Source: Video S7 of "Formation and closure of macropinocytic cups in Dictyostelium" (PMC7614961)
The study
The authors use lattice light-sheet microscopy and 3D image analysis to follow macropinocytosis, the uptake of droplets of medium through cups in the cell surface, in living Dictyostelium amoebae.

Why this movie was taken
It gives a close view of the membrane and actin cytoskeleton of individual cups. Cells are the axenic laboratory strain Ax2, untreated, in simple low-fluorescence medium, at about 22°C. Three stacked panels show the same field: top, magenta, F-actin (lifeAct-mCherry); middle, green, the lipid PIP3 (PkgE-PH-GFP), which marks the membrane of cups and new vesicles; bottom, merge. The panel colours are matched from the paper, not labelled in the frames. Images are maximum-intensity projections of 3D volumes, taken about every 2 to 3 s in general (1.7 s in one related series). A clock in seconds is printed, reading 0 in the first frame and 60 in the last; the file may join several sequences, with the clock restarting. Scale bar probably 2 µm, as in the matching figure.

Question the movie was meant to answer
How are the PIP3-marked membrane and the F-actin positioned relative to each other over time in a cup?

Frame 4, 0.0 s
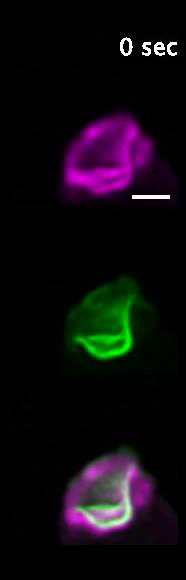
A macropinocytic cup is a patch of plasma membrane that the amoeba raises into a walled bowl and closes around a droplet of medium. Ax2 lacks the Ras brake NF1, so it makes large cups and can feed on liquid. From other work, active Ras and PI3-kinase build a PIP3-rich domain that becomes the cup's inner lining; SCAR/WAVE and Arp2/3 drive actin polymerization around its edge, pushing the walls outward, while actin underneath supports the bowl. After closure, the vesicle sheds its actin coat and later loses PIP3. The PH reporter shows the lipid and lifeAct the filaments, so the movie can test whether actin stays matched to the PIP3 membrane as the cup changes shape.

The cell already has a well-developed PIP3 domain backed by F-actin. PIP3 is strongest along one side wall and a curved basal membrane, with a second sheet spanning that curve, probably a fold or another wall of the same cup. F-actin overlaps much of this lining but reaches beyond it, forming a thicker band outside, on the cytoplasmic side, and continuing around regions where PIP3 is faint. Because depth is projected, bright lines partly mark membrane seen edge-on, and I cannot tell whether the basal pocket is still open.

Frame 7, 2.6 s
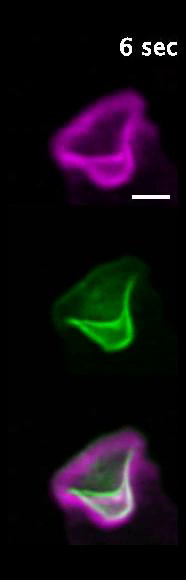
The amoeba is enlarging its cup by pushing the wall margin outward. By the printed clock, in 6 s the far corner advances about 1 µm (if the bar is 2 µm) and the opposite flank nearly as far, while the base follows by only about 0.5 µm, so this is growth more than drift. A broad F-actin band runs along the advancing margin, where PIP3 is faint, as expected if Arp2/3-driven polymerization at the lip pushes the wall; the movie shows filaments, not the nucleator.

The PIP3-rich pocket deepens by roughly a quarter as its spanning sheet moves away from the basal curve faster than the base follows. The sheet, basal membrane and side wall remain joined and F-actin-backed, so coat and membrane move together. The sheet may be a wall or lip crossing the cup; closure cannot be judged in projection.

A bright F-actin patch on the margin fades, as does the PIP3-poor lobe beside the cup, probably through filament turnover or redistribution.

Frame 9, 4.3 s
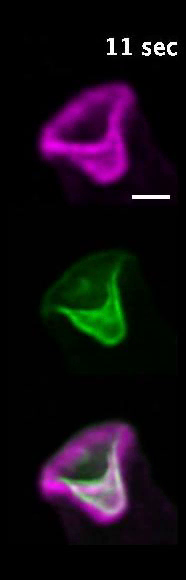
The cup keeps extending, but by 11 s on its own clock much of the movement is carriage of the whole structure. The flank corner advances about 0.8 µm and the far corner about 0.5 µm, while the base and side wall follow by about 0.3 and 0.5 µm, so net enlargement is smaller than before. The PIP3 pocket still deepens slightly, by about 10–20%, as its spanning sheet moves away from the base faster than the base follows.

F-actin builds up steadily at the flank corner, just beyond the point where the PIP3 sheet tapers out. That fits polymerization concentrated at the edge of the PIP3 domain, probably by SCAR/WAVE and Arp2/3, though less turnover or more overlapping wall could also brighten it. The side wall's PIP3 line now reaches nearer the far corner of the lip, through spread of the lipid or the wall turning edge-on. Actin still backs the base from outside, while along the sheet it lies mainly on the pocket-facing side. Closure remains unresolved.

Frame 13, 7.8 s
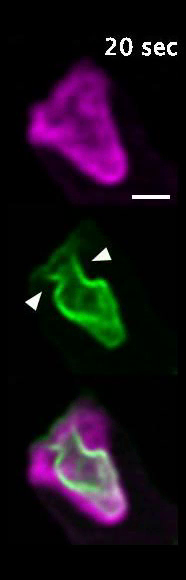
The cup shifts from enlarging to constricting, in two phases. Until about 17 s on the printed clock, the spanning sheet sweeps across the mouth while small PIP3-lined folds appear inside, and the F-actin-poor opening shrinks to a slit. This favours the sheet being a near lip or wall rather than part of the base. F-actin stays bright at the flank corner.

Then, within about 3 s, the PIP3 membrane buckles inward at both arrowheads. The gap between its two sides falls from roughly 3 µm to about 1 µm, leaving a necked, bag-shaped pocket. The outer F-actin edge does not follow: broad actin now lies outside the neck on both flanks, while actin still hugs the pocket's deep end. So membrane and outer scaffold part locally. Tension may be peeling membrane off its coat, or inward polymerization may be pushing it; the abruptness and the static outer edge favour peeling. Projection cannot show whether the neck has sealed.

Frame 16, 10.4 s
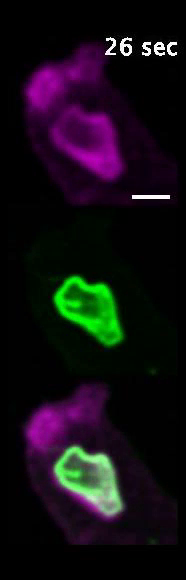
The amoeba has very probably sealed the cup into a macropinosome. By 22 s on the printed clock, PIP3 membrane runs unbroken across the former neck, leaving only a thin PIP3 tail toward the flank. The tail and the faint PIP3 arcs in the old lip then nearly vanish, probably as the lipid is degraded or disperses. The membrane parts just inside the rim, but nearly all the PIP3 domain enters the vesicle and the lip does not stay behind as a PIP3 cup. This fits the movie's opening card, "lip closure delamination": in other work, lip closure takes in most of the domain, whereas base closure leaves PIP3 at the surface (PMC7616836). Projection could still hide a narrow opening.

F-actin splits into two populations: a remnant recedes with the old lip, and a thinning coat stays on the vesicle, thickest on its deep end and side. The band beside the neck disappears by 26 s without closing in on the vesicle, favouring peeling over inward pushing, though not proving it.

PIP3 on the vesicle brightens, through continued synthesis or reporter released from the lip. A PIP3 spot inside it at 24 s becomes a short rod joined to the wall by 26 s, perhaps an infolding of slack membrane.

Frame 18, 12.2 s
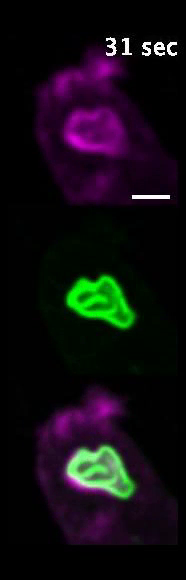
The new macropinosome is crumpling and beginning to shed its actin coat, unevenly. By 29 s on the printed clock its deep end has drawn back by about 0.9 µm, so the PIP3 outline is more compact; by 31 s that end is a blunt, PIP3-lined tail. F-actin, thickest there at 26 s, has almost left the tail but still hugs the rounder body, most strongly on its outer flank side. PIP3 stays bright on the bare tail, so the membrane keeps its lipid identity while the filaments go, probably by local disassembly outpacing new polymerization.

The internal PIP3 rod lengthens to roughly twice its former length, still joined to the wall, with no matching distinct F-actin line. This supports a fold of slack membrane, perhaps pushed in by the remaining coat or left by fluid loss; rotation in projection could exaggerate both fold and shrinkage.

At the old lip, the bright flank F-actin patch breaks into weaker patches while the far end brightens, and the flank retracts. The cell is probably recycling filaments into surface activity that lacks detectable PIP3.

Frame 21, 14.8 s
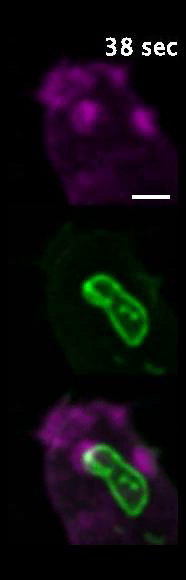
The remaining F-actin coat appears to squeeze the new macropinosome, driving fluid into its bare end. By 33 s on the printed clock, the actin-poor tail has swollen into a round bulb about 1.5 µm wide on a narrow neck; by 35 s the bulb is about 2 µm wide and the neck has opened. Meanwhile F-actin gathers into a bright cap on the opposite, crumpling end, through coat contraction or fresh polymerization. The internal PIP3 rod fades as the bulb grows, so unfolding slack membrane may supply its surface. This makes my earlier suggestion of fluid loss less likely than redistribution.

By 38 s the cap has collapsed to a small patch, and the vesicle relaxes into a shorter, two-lobed sac. PIP3 dims but still outlines it, so most actin leaves before the lipid does. PIP3 spots appear within the outline, possibly membrane remnants or wall folds seen in projection.

A new F-actin patch forms at the nearby cell edge beside faint PIP3, perhaps a ruffle.

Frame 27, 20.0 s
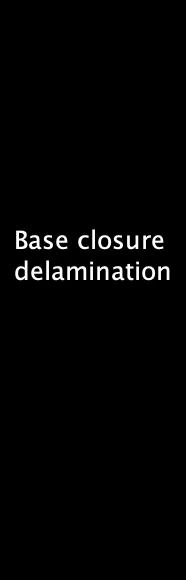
The macropinosome is losing its plasma-membrane identity within seconds of losing its coat. By 40 s on the printed clock the last F-actin cap has gone and the vesicle has become a shorter, folded sac, leaving a small PIP3 spot just beyond the formerly capped end, perhaps a membrane fragment. PIP3 then dims sharply by 42 s, and by 47 s the outline is barely traceable. Phosphatases probably convert the lipid once synthesis stops; in other work PI(3,4)P2, made by dephosphorylating PIP3, rises rapidly in macropinosomes after closure (PMC7616836). Bleaching is unlikely because PIP3 brightens elsewhere.

The cell meanwhile starts a new projection on the nearby flank: F-actin with faint PIP3 spreads outward from 40 s, and a sharp PIP3 line appears along its edge by 49 s. This supports a PIP3-positive ruffle, possibly an early cup. From 44 s a short F-actin streak also lies against the fading vesicle on the ruffle's side, either new actin on the vesicle or the ruffle's root in projection. The old lip becomes a PIP3-poor lobe with an F-actin rim and a thicker band at its base.

The title card, "base closure delamination", probably introduces another cup: one sealing deep inside, below a surviving lip, unlike the lip closure just shown.

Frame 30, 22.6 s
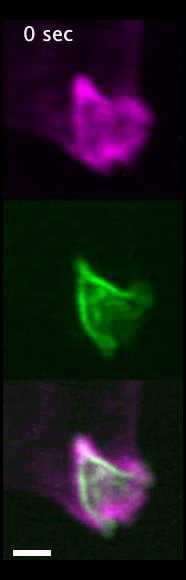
A second cup fills the view and the clock restarts at 0, so this is a new baseline and shows no change yet. The amoeba has already built a substantial cup: a curved PIP3 membrane, about 4–5 µm long if the bar is 2 µm, lies against the cell body as the base, and a nearly straight PIP3 wall meets it at an acute corner.

F-actin lies against both membranes on their outer side. It thickens into a wedge behind the corner, where the walls probably share a scaffold, but forms only a diffuse band behind the base. The outward-facing lip carries broad F-actin with faint PIP3, as in the first cup, except that PIP3-positive tips protrude where the base and wall end, with little F-actin. Weak PIP3 patches between the walls are probably folds or face-on lining.

So membrane and coat are closely apposed at the start. Delamination, announced by the title, would appear as PIP3 membrane leaving the actin behind it; projection hides whether the mouth is open.

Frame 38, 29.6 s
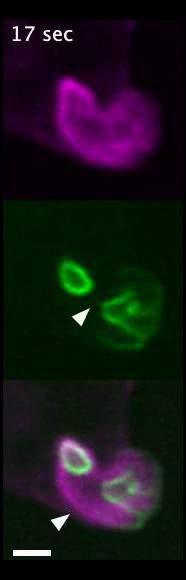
The amoeba closes a small macropinosome deep in the cup by letting base membrane delaminate from its actin. During the first 11 s on the printed clock, the weak internal PIP3 patches sharpen into an arched fold that meets the straight wall, partly enclosing the corner, while the base stays on its coat.

Then, within 4 s, the base PIP3 line splits. The corner part becomes a closed ring about 2 µm long, very probably a sealed vesicle; the rest jumps up to 2 µm toward the mouth. The F-actin band stays behind as a curved scaffold, now without PIP3, so the membrane was not pushed by advancing actin. Probably anchorage failed and tension pulled the membrane forward until it met and fused with the fold or opposite wall. This strengthens the peeling explanation for the first cup.

F-actin still caps the vesicle's original corner, but its newly formed face is nearly bare. By 17 s the leftover pocket narrows to a V and its PIP3 dims, probably as it flattens back into surface membrane.

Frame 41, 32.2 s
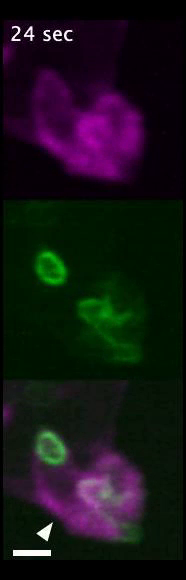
The amoeba strips the actin from its new macropinosome while building a fresh coat on the membrane left behind. Between 17 and 24 s on the printed clock, the F-actin cap on the vesicle's original corner fades to a weak trace, and the pointed ring relaxes into an oval. PIP3 stays strong all round, so, as in the first cup, filaments leave before the lipid does. Here the coat goes without visible squeezing or a bulb, perhaps because the vesicle is small.

The abandoned base scaffold thins and dims beside the vesicle but has not followed the membrane, leaving an F-actin-poor gap. From about 20 s, F-actin instead gathers around the delaminated pocket, brightest at its blunted tip by 22–24 s. New polymerization on PIP3 membrane probably explains this, though overlapping folds could contribute. This actin comes after the jump, so it cannot have driven it, supporting peeling. My flattening suggestion looks premature: the pocket remains folded.

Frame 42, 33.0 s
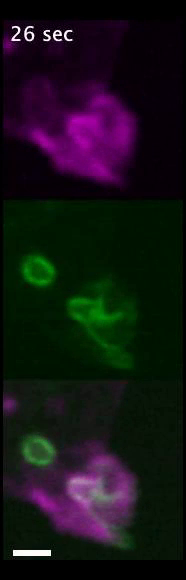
The amoeba has almost finished uncoating the new macropinosome, which is now rounding up. Over these 2 s of the printed clock, the faint F-actin around the vesicle falls by roughly 40%, to about twice the cytoplasmic level, and the abandoned scaffold beside it fades too, while the PIP3 ring goes from a tilted oval to nearly circular. Losing the last anchorage probably lets membrane tension even out its shape, though rotation in projection could contribute. PIP3 stays continuous and dims only about 10%, so the vesicle keeps its cup lipid almost without a coat.

The vesicle, leftover pocket and lip all shift about 0.5–0.7 µm toward the cell body, so this is mainly retraction of the whole region rather than transport of the vesicle alone.

The delaminated pocket keeps its PIP3 folds, and F-actin still follows its blunt tip closely. This supports re-coating after the jump. F-actin also persists as a dense streak along the outer side wall, so filament loss is local to the vesicle and old base.

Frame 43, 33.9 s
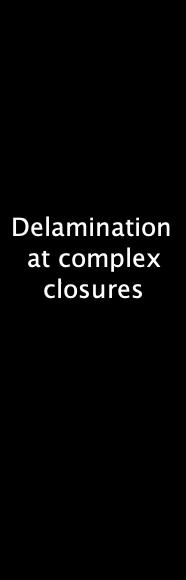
No cell is visible in this interval: the second cup's sequence ends at 26 s on its clock and a title card follows, so nothing new can be read about that macropinosome. It was last seen almost bare of F-actin but still ringed by PIP3, so this cup shows filaments leaving before the lipid, not the later lipid loss seen in the first. The fate of the re-coated pocket also stays open.

"Complex closures" probably means cups that seal at several places or around internal folds, perhaps making more than one vesicle. If delamination works there as in the second cup, PIP3 membrane should jump away from a stationary F-actin scaffold and meet another fold or wall. If actin instead drives the closure, F-actin should advance with or behind the moving membrane. The title only announces this, and the next cup needs its own baseline.

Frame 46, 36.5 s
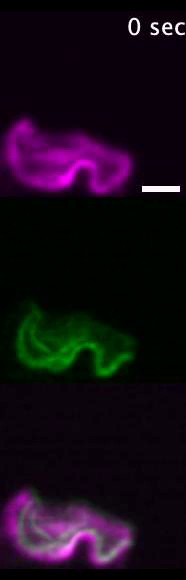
A third cup begins with the clock back at 0, so this is a baseline with no change to read yet. The amoeba has already built a cup about 6–7 µm across (if the bar is 2 µm), whose lining is not a simple bowl. One long PIP3 membrane, probably the base, folds sharply into the cup as a ridge about 1.5 µm high, dividing it into a large and a small lobe. A second PIP3 line inside the large lobe is probably another fold or an overlapping wall.

F-actin follows the ridge closely and is densest on its large-lobe flank, so membrane and coat are still together there. On the large lobe's side wall, F-actin forms a thick band outside the PIP3. Broad F-actin with weaker PIP3 spans the side opposite the base, probably lip or overlying wall.

The ridge could supply a meeting point for an internal seal; delamination would show as PIP3 membrane leaving this matched actin. Projection hides whether either lobe is open.

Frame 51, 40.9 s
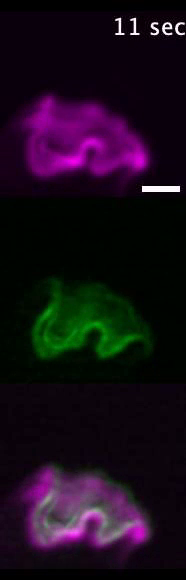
The amoeba is still extending this third cup, and its base has not delaminated. Over 11 s on the printed clock the whole structure moves outward by roughly 0.8–1 µm. The middle of the lip advances further, about 1.7 µm, so the cup deepens while its width barely changes.

The basal ridge moves with the cup and keeps its height, but its two flanks draw somewhat closer, making a tighter hairpin. PIP3 and F-actin remain matched around it, with actin still densest at its large-lobe foot, so this fold is held by its coat, possibly sharpened by polymerization or membrane compression.

The F-actin band spanning the large lobe fades, leaving an actin-poor hollow, while the inner PIP3 line becomes a clearer curve from the ridge foot up beside the side wall. It is probably a fold that could become a sealing partner, though no closed ring is visible.

F-actin builds up at the small lobe's outer corner, where the PIP3 lining bends and tapers, as at the first cup's flank. At the opposite lip tip, the compact patch splits and disperses, suggesting that polymerization shifts around the rim.

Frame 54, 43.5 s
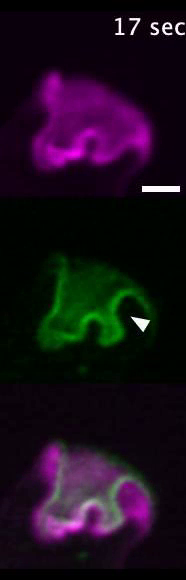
The amoeba delaminates part of the third cup's base. The membrane between the small lobe and its outer corner lifts slightly until 15 s on the printed clock, then arches up to about 1.8 µm into the cup within 2 s. The neighbouring corner advances only about 0.6 µm. A curved F-actin band stays along the old base line, and no distinct F-actin follows the PIP3 arch. Diffuse actin beneath it may be cytoplasmic or overlying wall. As in the second cup, this favours failed anchorage and tension-driven peeling over actin pushing.

The basal ridge stays matched to its actin, so it and the arch now flank the small lobe as a narrow pocket. They could seal it by meeting, but no closed ring is visible.

The lip extends another 1.3 µm or so, while the large lobe's side wall bends inward. The lobe's inner PIP3 curve blurs into the lining without forming a vesicle, so my earlier suggestion of it as a sealing partner is weakened.

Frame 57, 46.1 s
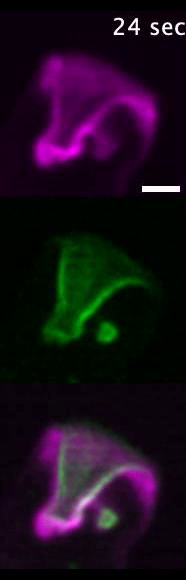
The amoeba seals the small lobe as a macropinosome by joining the delaminated arch to the basal ridge. Between 17 and 20 s on the printed clock, the arch's inner side swings roughly 1 µm onto the ridge, which barely moves. PIP3 then forms a closed ring about 1.1 µm wide and a separate, nearly straight new base running from the ridge to the outer corner. Very probably the membranes fused here, well below the lip; projection could hide a residual connection.

F-actin still outlines the hairpin ridge at 20 s, so its coat probably held this partner in place while tension straightened the loose membrane. By 24 s the vesicle's remaining F-actin, mainly facing the ridge, has fallen by about a third and the abandoned base scaffold by about two thirds, while PIP3 on the vesicle is undiminished. The diffuse actin beneath the arch also clears, suggesting a disassembling network rather than cytoplasmic background.

Meanwhile, an F-actin line sharpens along the new base, largely because the haze behind it clears; its own signal rises only modestly, mostly near the outer corner. Re-coating is therefore possible here but less clear than in the second cup. The remaining cup stays PIP3-lined and its lip extends nearly 1 µm, so one seal does not end the cup.

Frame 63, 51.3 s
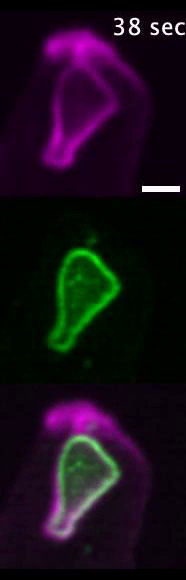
The amoeba closes the remaining cup as a second, much larger macropinosome, about 5 µm long, so this cup yields two vesicles. Between 26 and 29 s on the printed clock, PIP3 membrane leaves the outer corner, pulling back nearly 2 µm while the corner's dense F-actin stays put. The mouth narrows from roughly 5 to under 2 µm, and by 31 s PIP3 forms a continuous ring, very probably sealed about 1 µm below the rim. This again suggests delamination, but F-actin fills the wedge behind the moving membrane, so inward polymerization may help.

The abandoned lip loses its PIP3 arc by 35 s, and its F-actin recedes from the vesicle. A PIP3 spot left between them may be a scission remnant.

The new vesicle's thick F-actin thins at its deep end after 33 s, leaving a fine coat under strong PIP3. The first vesicle's PIP3 is nearly gone by 33 s, about 13 s after sealing, so each vesicle matures on its own schedule.

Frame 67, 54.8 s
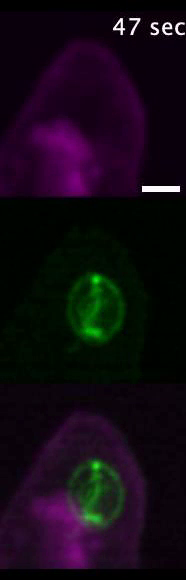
The amoeba strips the coat from its large macropinosome, and the vesicle rounds up as its scaffold goes. Until 40 s on the printed clock, thinning F-actin still outlines the angular sac. By 42 s the old lip's F-actin has collapsed and the coat is reduced to traces, including a streak across the vesicle. By 44 s both are essentially gone, the narrow deep end has withdrawn, and the vesicle has shortened from about 5.4 to 3.8 µm. The coat therefore probably held the elongated shape against membrane tension.

PIP3 again outlasts the filaments. As the vesicle rounds, internal PIP3 folds become prominent, probably because a rounder shape needs less membrane for the same volume, though projected surface wrinkles are possible. By 47 s the outline dims while a bright fold spans the vesicle, now slightly deeper in the cell.

A PIP3-poor F-actin mass builds beside it, probably separate protrusive activity: it does not follow the vesicle membrane as a renewed coat would.

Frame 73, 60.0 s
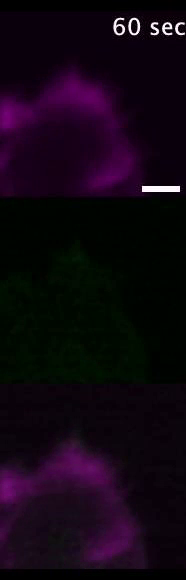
The large macropinosome is losing its PIP3 while the amoeba turns to new protrusion. The vesicle's outer PIP3 outline roughly halves again between 47 and 53 s on the printed clock, about 22 s after sealing, while the vesicle is still essentially whole in view. Its internal folds change from a loop to a hairpin, then a bar. They probably look brighter because they stack membrane, so their persistence need not mean slower lipid loss. Phosphatases probably remove PIP3. From 53 s the vesicle slides against the field's border, so the missing outline at 56 s and the disappearance of the fading bar between 58 and 60 s mix lipid loss with exit; when PIP3 is finally gone cannot be read.

The PIP3-poor F-actin mass opens into an arc that sweeps past the vesicle to the retracting cell edge. It merges there by 58 s, and the edge turns ragged and pushes out again. This supports my reading of separate activity, perhaps an actin wave, rather than re-coating.

Overall, F-actin and PIP3 match while cups grow, part locally at closure, and leave vesicles in order: filaments first, lipid later.

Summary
Dictyostelium drinks by raising a PIP3-lined, actin-supported cup and sealing it at the lip or deeper, at the base. From other work, Ras and PI3-kinase maintain the lining while SCAR/WAVE and Arp2/3 build actin at its edge. The movie shows three cups, each timed by its own clock.

The first, labelled lip closure, extends until about 11 s. At 17–20 s its membrane buckles inward while the outer actin stays put, and it is probably sealed by 22 s. Its coat gathers into a cap as a bulb swells (33–35 s). The coat is gone by 40 s and PIP3 nearly gone by 47 s.

In the second, labelled base closure, base membrane jumps off its actin within 4 s (11–15 s), leaving a small vesicle that is nearly uncoated by 26 s.

The third, labelled complex, seals twice: a small lobe at about 20 s, after its base arches up, and the large remainder by 31 s. The large vesicle rounds as its coat disappears (40–44 s); its PIP3 outline falls to about a fifth between 40 and 53 s, before it leaves the field. The sealing times are inferred from projections.

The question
PIP3 membrane and F-actin are closely apposed along cup walls and base, with actin mainly on the cytoplasmic side and extending beyond PIP3 at the lip (0 s, first cup; 11 s, third cup). Near closure they separate locally: membrane moves inward and leaves an actin scaffold behind (17–20 s, first; 11–15 s, second; 15–17 s, third). New vesicles then lose actin before PIP3 (31 s, first; 24 s, second).

The movie answers the positional question clearly, but only partly explains it. Peeling under tension fits best and matches the published model, in which the scaffold stretches the cross-linked membrane until it delaminates (PMC7616836). Yet force and anchorage are not measured here, inward polymerization may help the third cup's large closure, and projection hides the final seal.

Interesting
1. In the second cup, actin gathers on delaminated membrane only after it has moved: the signal on the pocket tip rises by about 60% from 15 to 24 s. PIP3 may license a fresh coat that stabilizes the remaining cup. Moderately sure for this cup, since folds overlap; the third cup's new base gains little actin beyond what clearing haze reveals. Test: image SCAR/WAVE or Arp2/3 alongside PIP3, and acutely inhibit Arp2/3 or PI3-kinase.

2. The first vesicle's bare end swells into a bulb while actin caps the other end (31–35 s). Its total actin signal changes little meanwhile, though bright areas saturate, so a gathering coat may redistribute fluid within it. Low to moderate confidence, from one case. Test: measure volume in 3D with a fluid dye, and compare myosin II-null or Arp2/3-inhibited cells.

3. PIP3 nearly disappears about 13 s after sealing in the small third-cup vesicle, but takes about 20–25 s in the first cup's and is still fading at 22 s in the third cup's large one; the second cup's 2 µm vesicle has barely dimmed at 11 s. Loss may scale with membrane area or supply of phosphatase. Low confidence, from four vesicles, two not followed to the end. Test: track many vesicles by size, and image or delete the phosphoinositide phosphatases.

